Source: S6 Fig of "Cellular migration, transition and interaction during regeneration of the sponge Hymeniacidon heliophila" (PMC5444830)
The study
The authors put coverslips inside cut sponges kept in the sea for at least four days, then remove them with a layer of internal tissue attached. They use this organotypic culture, kept in natural seawater at 18–20 °C, to study cell behaviour during the first hours of regeneration by time-lapse microscopy, histology and electron microscopy.

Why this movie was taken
It follows choanocyte chambers, which in the intact sponge are spherical structures made of flagellated epithelial choanocytes. Living internal (endosomal) tissue was labelled for 15 min with Hoechst 33342, a DNA dye that marks nuclei, and filming began right after labelling. The dye emits blue; the signal is shown here in green, probably a display colour. Single panel, disk confocal on an inverted microscope. The paper gives one image every 10 min; the printed clock, read as hours:minutes, runs from 00:00 to 11:00 over 67 frames. Scale bar 50 µm. No added treatment is mentioned for this movie.

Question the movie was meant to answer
What happens to the shape, position and cell arrangement of the choanocyte chambers over time in the culture?

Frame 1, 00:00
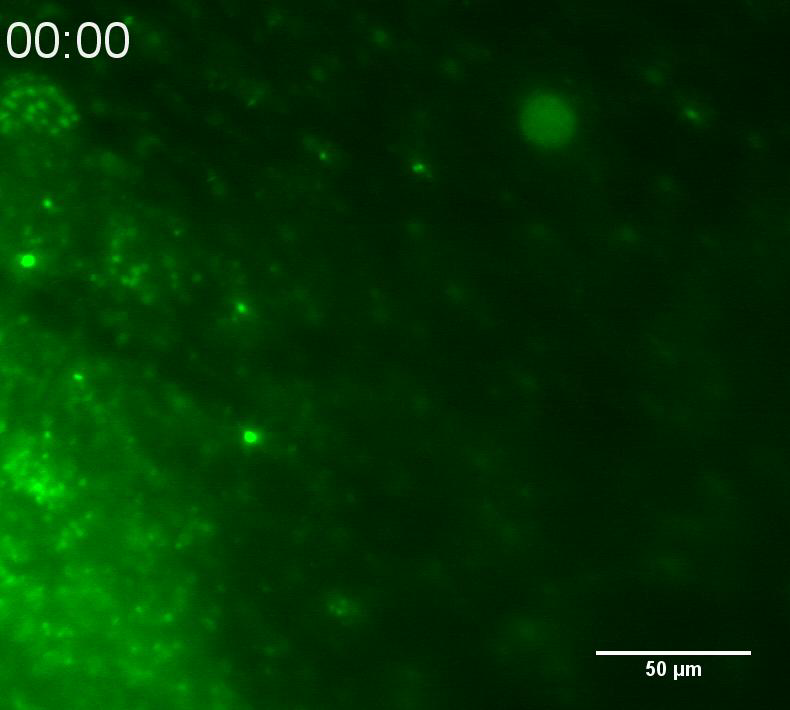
The sponge's pumping tissue has just been cut out of its canal system, and its choanocyte chambers are the units to follow. In an intact sponge, each chamber is a hollow ball of choanocytes whose beating flagella drive water through the canals and whose microvillar collars trap food. Around the chambers lies the mesohyl, a collagenous matrix crossed by motile cells such as archaeocytes. Hoechst marks only DNA, so flagella, collars and membranes go unseen, and a chamber must be recognised by how its nuclei are grouped.

At this start, at least one chamber still looks intact: at the upper edge of the dense tissue, small nuclei about 2 µm wide sit evenly in a rounded group some 25 µm across. A looser cluster below it and a brighter one deeper in the tissue are probably chambers too, cut at other levels or already disturbed. Scattered single nuclei in the sparse zone beyond probably belong to mesohyl cells; the brightest, compact ones could be condensed nuclei of dying cells. The smooth 18 µm disc shows no separate nuclei, so I would not call it a chamber.

The movie asks whether choanocytes without their canal network keep their epithelial ball, move with it or disperse.

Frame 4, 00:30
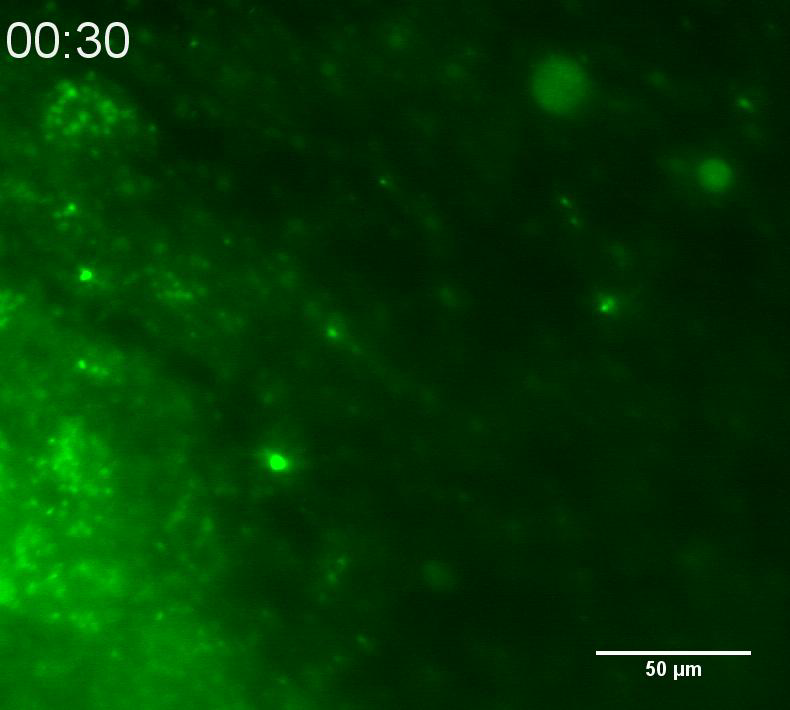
The chamber is being carried outward as a unit: its small nuclei stay packed in one rounded group as it moves roughly 15 µm toward the sparse zone in 30 minutes. A bright nucleus just below it and the looser cluster beside that nucleus shift a similar distance the same way, so the choanocytes are probably riding with spreading mesohyl rather than each crawling on its own. Stage drift cannot explain everything, because the smooth disc moves mostly sideways to this flow and one cell ahead covers nearly 50 µm, a pace that suggests active migration.

The chamber now measures about 30 µm across; my earlier 25 µm was low because the field edge cut it off. Its nuclei look less even, with a dark gap near the centre. That could be the lumen in a new optical section, or early loosening between choanocytes. The looser cluster has not regained a rounded shape.

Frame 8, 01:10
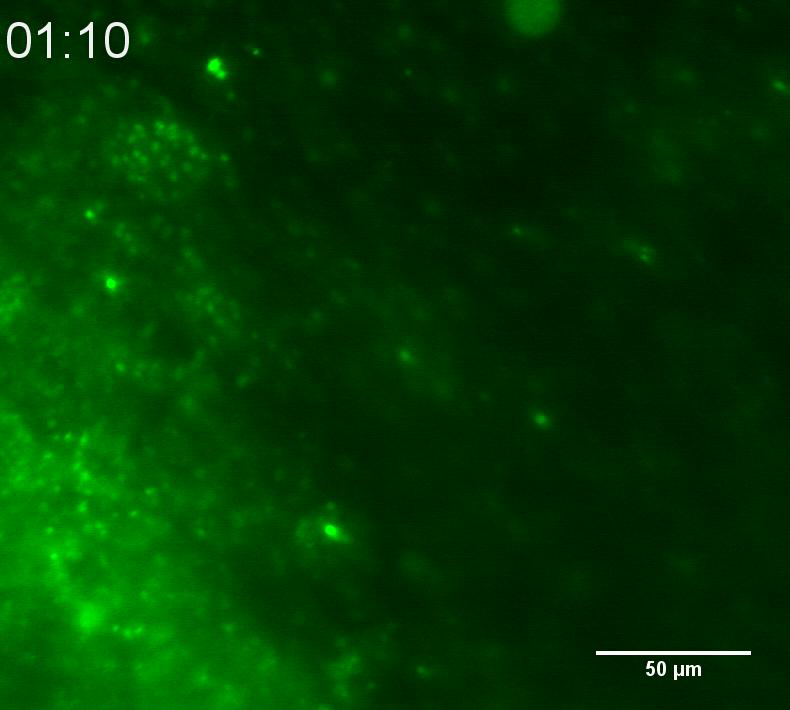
The chamber is now moving through its surroundings as well as with them. Its choanocytes travel about 25 µm outward in 40 minutes, with nearly half of that in the last 10, while the bright nucleus below it nets about 8 µm and the looser cluster about 13 µm. This weakens my idea that all three simply ride spreading mesohyl. The choanocytes may be crawling as a cohesive group or being pulled by attached mesohyl cells, but Hoechst cannot show which.

The group bulges to one side along the way, then is rounded again by 01:10, so its cells can shift without separating. Nuclei now fill the former central gap, which favours a changed view of the wall and lumen over lasting loosening.

A cell carrying several bright spots passes just ahead of the chamber at roughly 2–4 µm/min, without visibly joining. It is probably a motile mesohyl cell, perhaps with ingested DNA. Deeper, the bright cluster looks more scattered, through either dispersal or a focus change.

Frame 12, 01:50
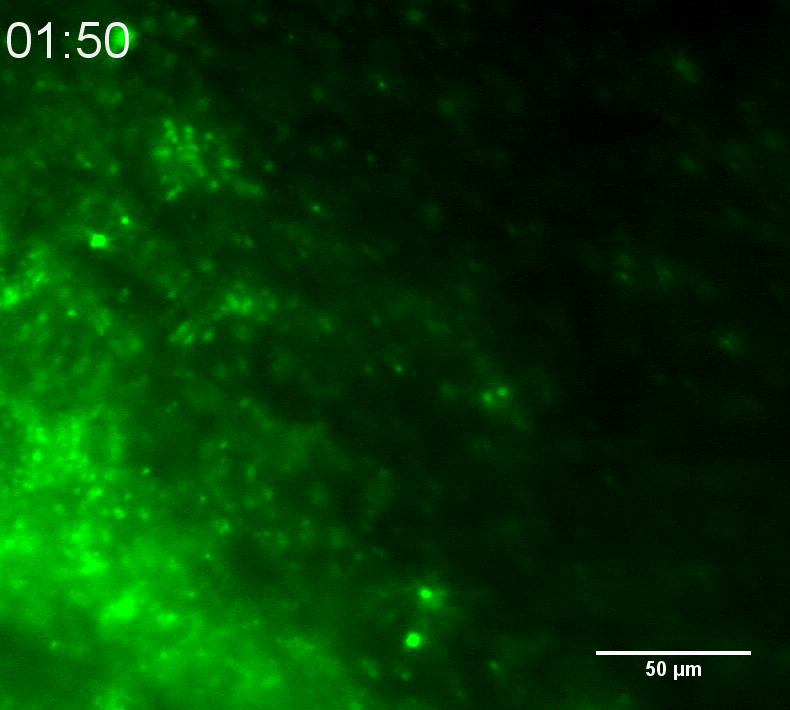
The chamber is carried along with its tissue while its outline becomes less regular. Its choanocytes move about 11 µm outward, over half of it in the first 10 minutes. The looser cluster, a small nucleus beside the chamber and a deep bright patch shift by similar amounts, so bulk spreading or drift can account for this stretch, without independent crawling of the chamber as I suggested earlier.

The choanocyte nuclei are still rounded up at 01:20, but by 01:50 they form a ragged patch with short rows extending from it. The choanocytes may be loosening from their epithelial ball, though the whole field changes in contrast at 01:50 and a new focal plane could expose a different part of the wall. They remain grouped, so this is not yet dispersal.

Single cells behave differently: one bright cell at the tissue margin covers about 37 µm outward (0.9 µm/min), probably a migrating mesohyl cell, while the bright nucleus below the chamber moves about 14 µm toward it, against the outward shift.

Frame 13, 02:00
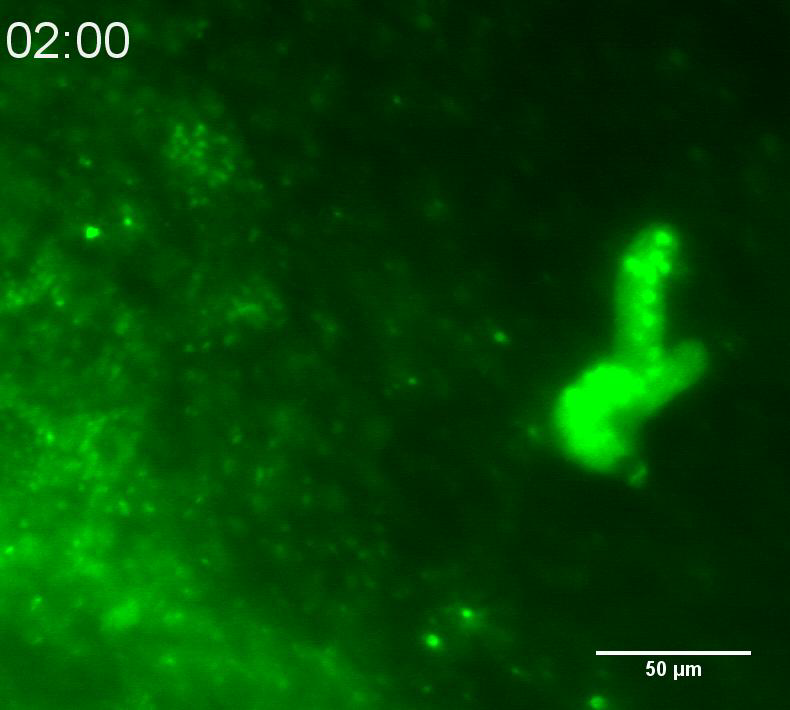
The choanocytes are still holding together as a chamber. Their small nuclei again form a compact, evenly dotted, rounded group about 23 µm wide, without the short rows seen at 01:50. That weakens my suggestion of loosening, since those rows were more likely another focal section than cells leaving. The chamber and the looser cluster both shift about 4 µm outward, so passive carriage with the tissue still fits. The bright nucleus below edges about 3 µm the other way. At the tissue margin, the two bright cells advance outward, roughly 6 and 15 µm if I have matched them correctly, probably as migrating mesohyl cells.

A strongly labelled, lobed body about 80 µm long now lies in the sparse zone, where only faint nuclei lay 10 minutes earlier. Scattered sponge cells could hardly assemble it so fast. Its smooth outline and the bright spots along one lobe suggest a small organism or tissue fragment that arrived whole, but I cannot identify it. It is not a newly formed chamber.

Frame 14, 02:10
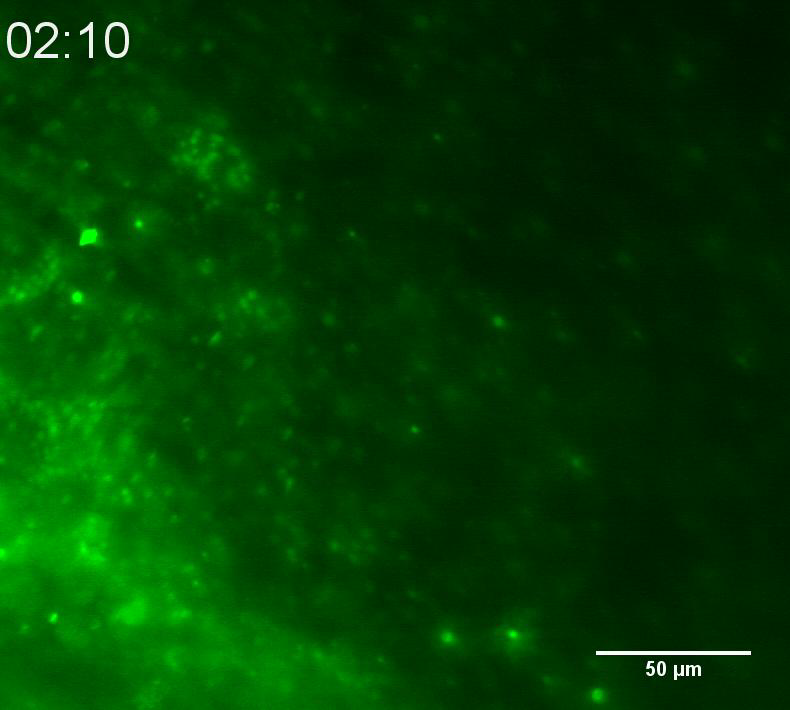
The chamber remains a cohesive unit. Its choanocytes advance about 5 µm outward, and their small nuclei stay grouped, though the group looks more oblong, roughly 28 µm along the direction of travel. That could be slight stretching as surrounding mesohyl pulls on it, or another section through the wall; no choanocytes visibly leave. The small nucleus below moves about 3 µm the same way, but the looser cluster only 1–2 µm, so uniform drift does not explain everything.

Single cells remain the fastest movers. If matched correctly, the two bright margin cells advance about 5 and 16 µm, probably as independently crawling mesohyl cells.

The lobed body is gone, leaving no trail of nuclei or gap in the tissue. Disintegration would probably leave labelled debris, so it more likely swam, crawled or drifted away. This strengthens the view that it was a transient visitor, perhaps a small organism, and not part of the sponge's reorganisation.

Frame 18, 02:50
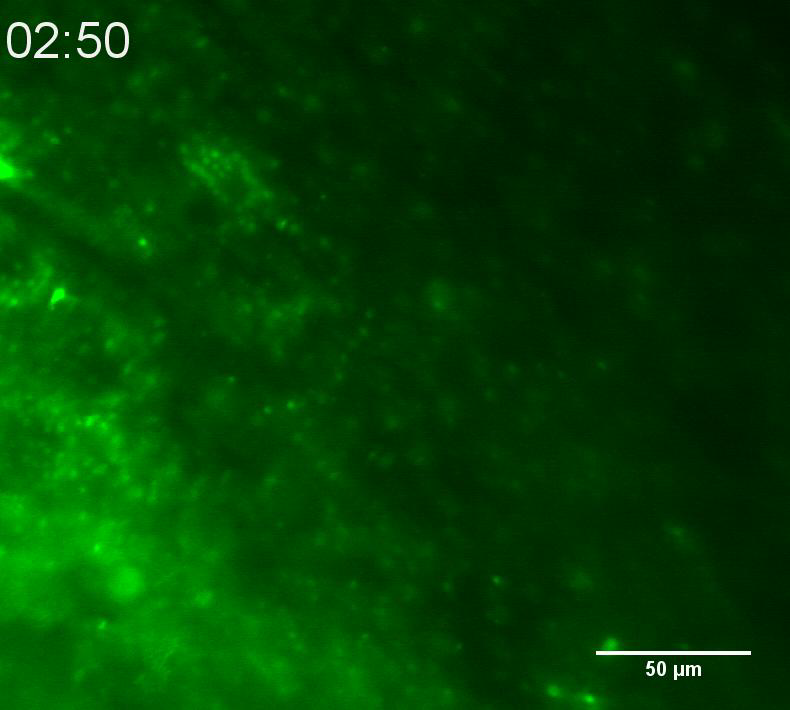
The chamber is being drawn out lengthwise, and its choanocytes stay together as it changes shape. The group lengthens step by step to about 35 µm and narrows to roughly 15 µm, with its nuclei lined up in rows along the axis of travel. Because the change builds over 40 minutes, it favours the stretching I suggested at 02:10 over a chance focal section, though tilt could contribute. Cells in the wall are probably sliding past one another or being pulled by attached mesohyl; the dark strip between two rows may be a flattened lumen. The chamber advances only about 6 µm, as does the small nucleus below it, so transport still looks largely passive. The few nuclei ahead were already there and need not have left it.

At the tissue margin, two bright cells cover about 35 µm outward. They line up with a third at 02:30, but that cell then moves off along another path, so the meeting brought no lasting three-cell cluster. Such divergent paths favour active migration.

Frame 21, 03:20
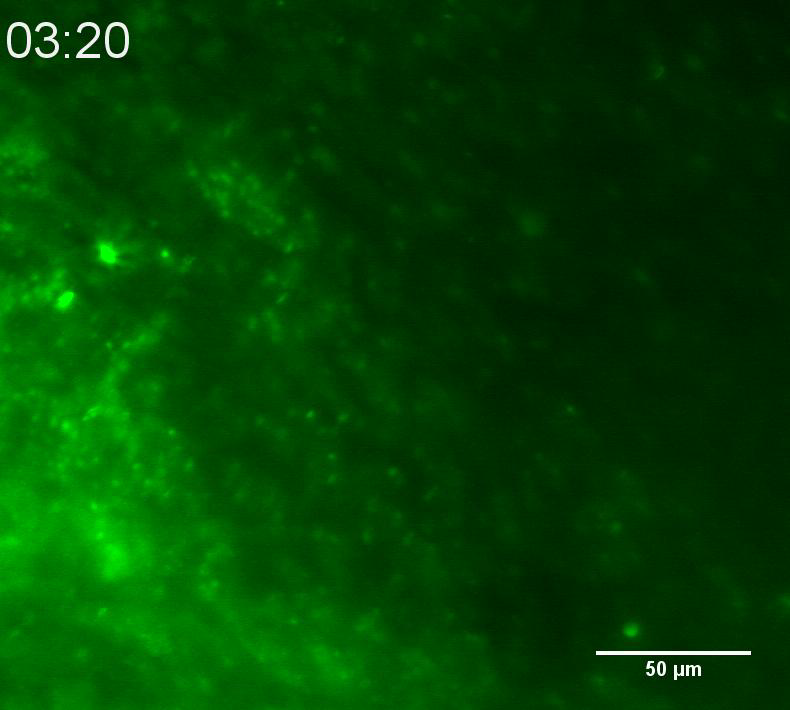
The choanocytes keep the drawn-out chamber they formed earlier: it advances about 9 µm along the tissue margin, still roughly 35 µm long, with its nuclei in an oblong group. This carries it closer to the looser cluster, from about 50 to 43 µm between centres. At 03:10 the group looks split into a dotted patch and a trailing row, but by 03:20 it is continuous again, so that was probably a different section through the wall. More small nuclei now curve from its leading end toward the looser cluster. They may be departing choanocytes or mesohyl cells brought into focus; nothing yet shows the chamber breaking up.

A very bright cell crosses the tissue behind the chamber, covering about 42 µm, of which some 24 µm falls between 03:00 and 03:10. Its bright neighbour moves only about 2 µm, so flow of the whole tissue cannot explain this; it is probably a crawling mesohyl cell. At the dense tissue's edge, a strand of nuclei appears by 03:00 and persists, perhaps cells aligned along a matrix tract or canal lining.

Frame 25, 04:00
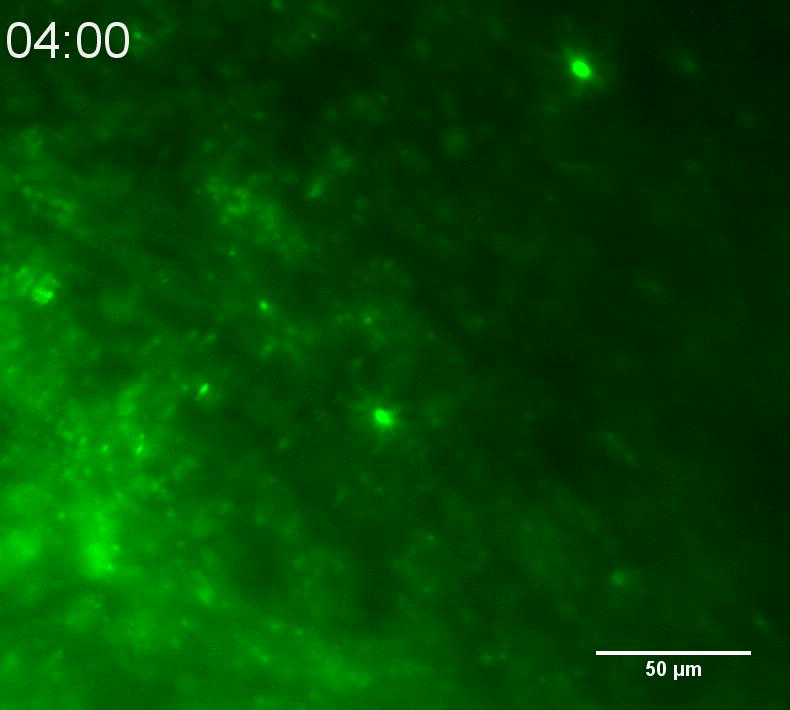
The chamber has almost stopped travelling, while single cells around it stay highly mobile. Its choanocytes shift only about 4 µm along the tissue margin in 40 minutes but remain in a drawn-out group roughly 35 µm long, so the elongation outlasts the transport. By 03:50 a small clump of nuclei lies just off one side of the chamber, and by 04:00 it sits about 10 µm away. These may be choanocytes detaching, but mesohyl cells coming into focus would look the same.

The very bright cell crosses about 104 µm beside the nearly still chamber on an almost straight course, quickening from about 2 to 3 µm/min. Such persistence strengthens the case for a crawling mesohyl cell, perhaps an archaeocyte guided by matrix. The small nucleus below the chamber hardly moves until 03:40, then travels about 30 µm by 04:00 if matched correctly, so it is not simply a passive marker of tissue flow. Another bright cell enters the sparse zone by 03:50.

The nuclear strand I called persistent is no longer distinct by 03:50, which weakens the canal-lining idea unless it left focus.

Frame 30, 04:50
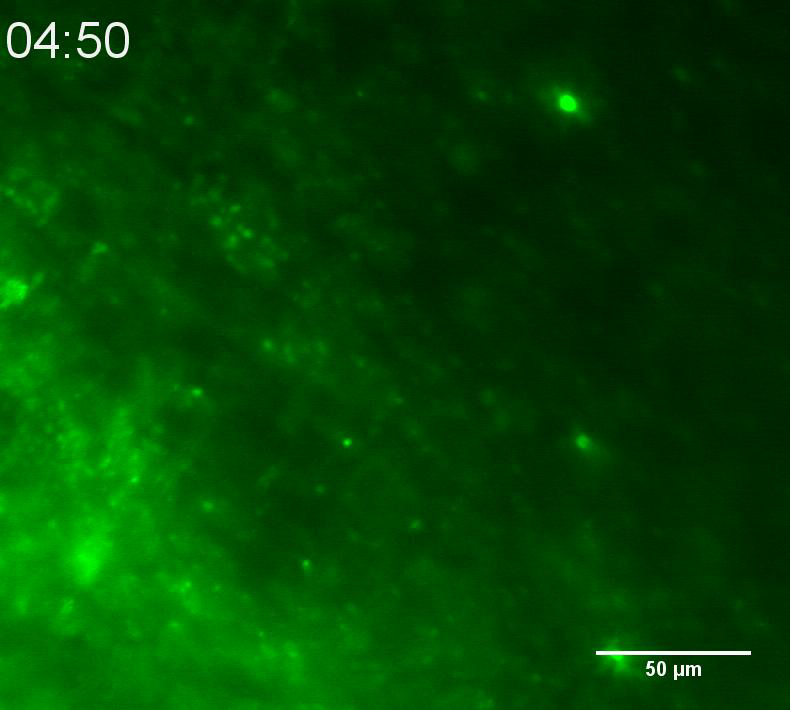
The chamber is barely travelling, and its choanocytes may be spacing out without leaving the group. It shifts only about 8 µm, and its drawn-out patch is still roughly 35 µm long. At 04:20 the nuclei form short diverging rows, but by 04:50 they are separate, more widely spaced dots. Loosening of the epithelial wall is possible, though a new section through it could look similar. The small clump I suggested might be detaching is no longer distinct from 04:10, so it does not establish shedding.

Around the chamber, single cells migrate at their own pace. The very bright cell keeps a nearly straight course for another 109 µm at 2–2.5 µm/min, while a sparse-zone cell crosses toward it in stop-and-go steps (45 µm) and passes without joining. The small nucleus below the chamber gradually speeds up, covering 52 µm, while another at the dense tissue's edge moves only 2–3 µm. Such contrasts favour crawling mesohyl cells over flow of the whole tissue.

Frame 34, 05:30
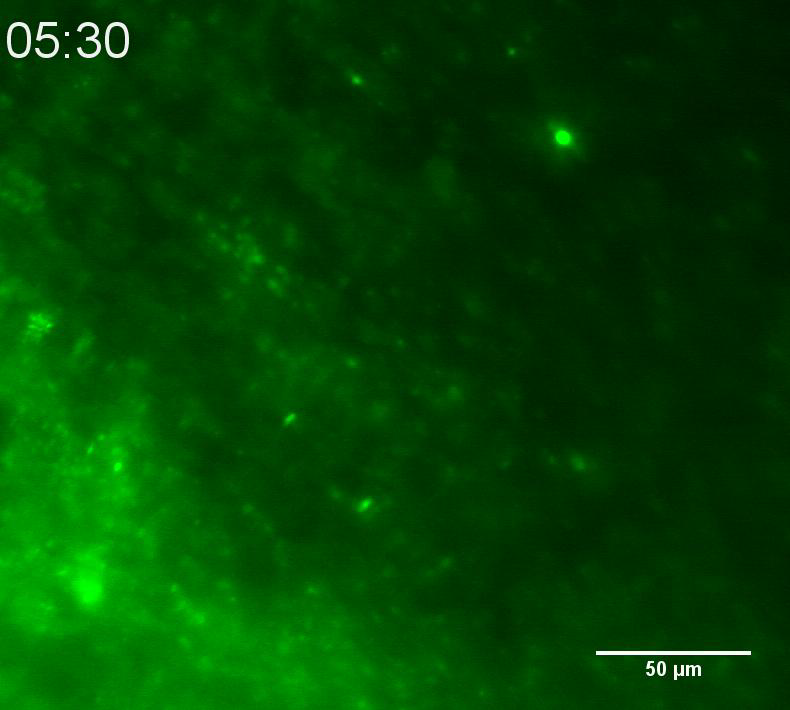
The choanocytes remain one elongated chamber, and they do not keep spreading apart. Their nuclei look widely spaced at 05:10, almost ringing a dark gap, but by 05:30 they lie close together in an oblique band still about 35 µm long. This weakens the loosening of the epithelial wall that I suggested at 04:50; rearrangement within the wall or a changing section through it fits better.

The chamber moves about 7–8 µm along the tissue margin and slightly toward the dense tissue. The deep bright patch and the brightest sparse-zone cell each shift 9–11 µm in a similar direction, so much of this transport is probably shared sliding or drift, and it is not outward spreading. A dotted group behind the chamber, perhaps another chamber, hardly follows, so the tissue may be deforming unevenly. The looser cluster ahead moves less, and the chamber keeps closing on it, to under 40 µm between centres.

The small nucleus below the chamber covers about 21 µm, fastest between 05:00 and 05:20, probably as a crawling mesohyl cell. In the dense tissue, a compact group of bright spots about 9 µm wide advances roughly 14 µm and becomes clearer; it could be a choanocyte cluster or a cell carrying ingested DNA.

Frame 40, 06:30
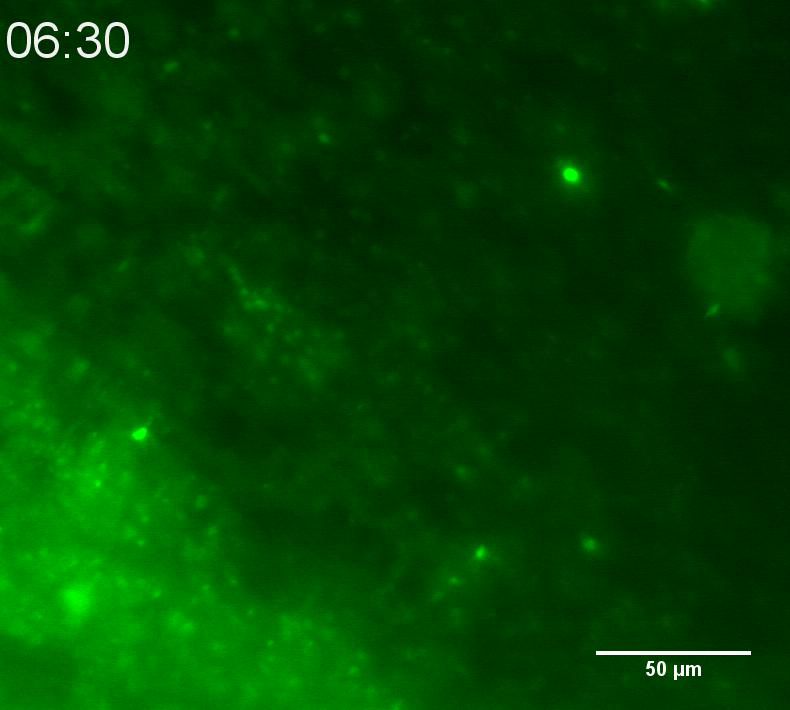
The chamber runs up against the looser cluster, and the two sets of nuclei come to form one long body. At 05:40 a dark gap still lies between them, with centres about 30 µm apart. By 06:10 the cluster is a row beside the chamber's end, about 20 µm between centres, and by 06:30 no gap is left in a patch with a trailing row. The lengthening to about 45 µm is therefore at least partly two neighbouring groups, probably two chambers, and not only stretching of one wall. Nuclei cannot show whether their walls have joined or merely touch or overlap in depth.

The chamber advances about 22 µm along the tissue margin and partly toward the dense tissue, roughly twice the shift of the brightest sparse-zone cell, while the deep bright patch moves only about 5 µm. Shared drift explains only part of this.

The compact spotted group travels about 48 µm along the dense tissue, nearly 18 µm of it between 05:50 and 06:00. As its spots merge into one bright body about 5 µm wide, the reading of one motile cell with ingested DNA gains over a choanocyte cluster, though turning or refocusing could contribute.

A smooth body about 28 µm wide drifts in from the open side from 05:50. Without separate nuclei, it cannot be identified as a chamber.

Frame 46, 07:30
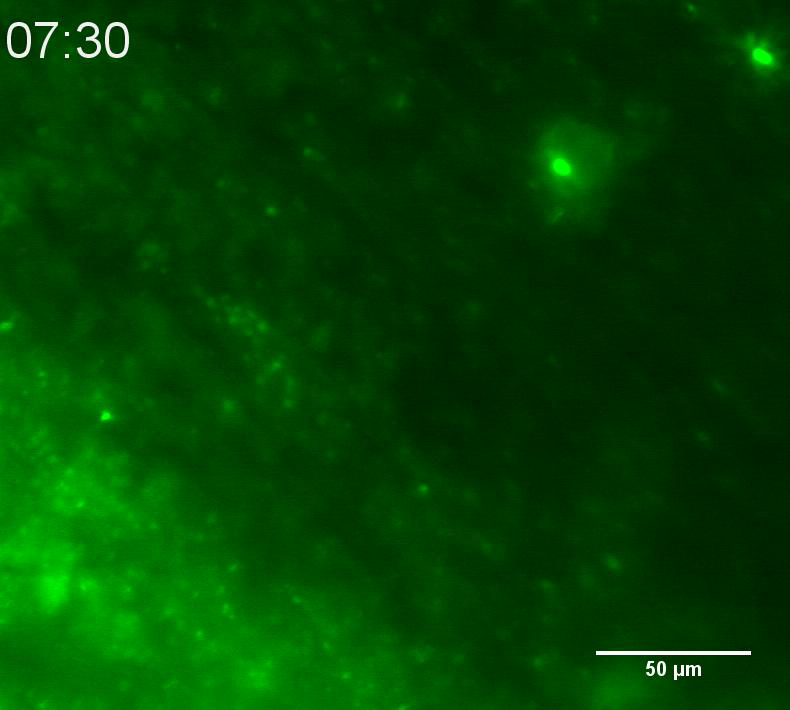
The joined group has stopped advancing and slips back a little, and its choanocytes begin to separate again into two clusters. It holds roughly the same place until 07:10; then the cluster that was the original chamber moves about 8–10 µm back along the margin by 07:30. The deep bright patch makes a similar net shift, so part of this probably reflects tissue relaxation or drift. The whole body varies between roughly 35 and 45 µm in length. By 07:30 a gap of about 8 µm separates a compact band of nuclei from a sparser trailing part, which lies where the looser cluster had joined. The trailing nuclei may be that second group, although a changed section through one stretched wall could look similar. No scattering of single choanocytes is clear.

The bright cell at the dense tissue's edge advances about 13 µm by 06:40, then turns back about 25 µm, consistent with a crawling mesohyl cell.

The smooth body glides about 58 µm at a steady 1 µm/min, keeping one small elongated nucleus at its margin, probably an attached cell. By 07:30 it overlaps the brightest sparse-zone cell, which barely yields; they may lie at different depths, so this does not show engulfment.

